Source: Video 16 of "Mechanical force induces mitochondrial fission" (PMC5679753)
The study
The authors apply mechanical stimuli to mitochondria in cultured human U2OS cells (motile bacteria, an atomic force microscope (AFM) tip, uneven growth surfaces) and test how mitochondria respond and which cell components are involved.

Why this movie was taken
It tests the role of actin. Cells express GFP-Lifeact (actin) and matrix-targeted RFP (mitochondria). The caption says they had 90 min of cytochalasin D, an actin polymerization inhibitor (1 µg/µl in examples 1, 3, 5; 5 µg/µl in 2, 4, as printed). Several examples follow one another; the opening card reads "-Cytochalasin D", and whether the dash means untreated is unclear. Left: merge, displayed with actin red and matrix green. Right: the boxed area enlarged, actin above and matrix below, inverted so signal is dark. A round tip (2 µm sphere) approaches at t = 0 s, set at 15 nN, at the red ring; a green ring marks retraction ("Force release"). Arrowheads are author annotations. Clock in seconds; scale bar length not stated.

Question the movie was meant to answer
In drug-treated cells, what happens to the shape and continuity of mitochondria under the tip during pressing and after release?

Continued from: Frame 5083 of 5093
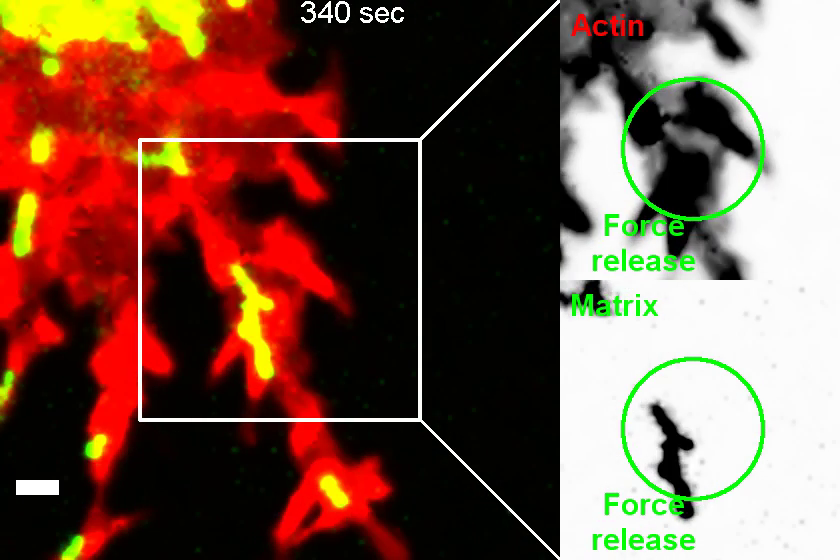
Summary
Mitochondria in these U2OS cells are tubules that can bend, thin, divide and fuse, while cortical actin bears load applied from above. In three presumed untreated cells, pressing was followed by loss of continuity at or beside the pressed site. In examples 1 and 2 the tubule thinned at contact (0 s), showed a matrix gap by 70 s and remained in two pieces after release (260 and 220 s). In example 3 the pressed, already kinked shaft narrowed and recovered, but shed a side branch at about 120 s, which probably fused with a neighbour by 340 s.

Five "+" cells had the coarse, retracted or arborised actin expected after cytochalasin D. All five pressed sites showed thinning followed by a matrix gap: at 50, 70, 20 (second tubule 50), 40 (partner about 70) and 100 s. No halves rejoined in the four cells filmed after release. The order fits mechanical thinning followed by staged scission, probably by Drp1, which was not imaged; in the authors' Drp1-depleted cells, pressed tubules stayed continuous for about 5 min.

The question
In drug-treated cells, mitochondria narrowed under the tip at once, parted 20 to 100 s into pressing and stayed parted after release. Frames 2233 to 2638, 2827 to 3214, 3403 to 3943, 4123 to 4456 (no release shown) and 4645 to 5086 show the treated cells; frames 343 to 730, 919 to 1288 and 1477 to 1954 give the untreated comparison (gaps at 70 to 120 s). Normal actin assembly therefore does not seem essential for division after pressing, with no obvious difference between the two printed doses. Residual actin could still help. Selected examples cannot reveal changed frequency, and a matrix marker alone cannot date the cutting of the outer membrane.

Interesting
1. Not every matrix gap lasted. In the second treated cell a gap at the edge of the pressed area closed by 160 s, and in the fifth a distal gap closed by 120 s. Matrix may have been squeezed from a still-connected neck, or the ends re-fused. I am confident the gaps closed, unsure why. Outer-membrane labelling plus photoactivated matrix, with and without mitofusin loss, would separate these.

2. In untreated example 2 the neighbouring tubule within the ring stayed continuous while its partner divided, yet in the third treated cell both parallel tubules parted, 30 s apart. Load may have differed, or only some sites may be primed by ER contact or Drp1. The difference is clear, its cause a guess. Imaging Drp1 and ER during presses at matched depth would test it.

3. Lifeact under the tip fell by about 40 to 75% in the first pressed image of all five treated cells, but by under 20% in the three untreated ones, which cleared gradually. A drug-softened cortex may yield faster, so the same force may not be the same deformation; thin arms, focus or display saturation could also contribute. I am fairly sure of the difference, much less of its cause. Recorded indentation depth, a membrane marker and z-stacks would test it.

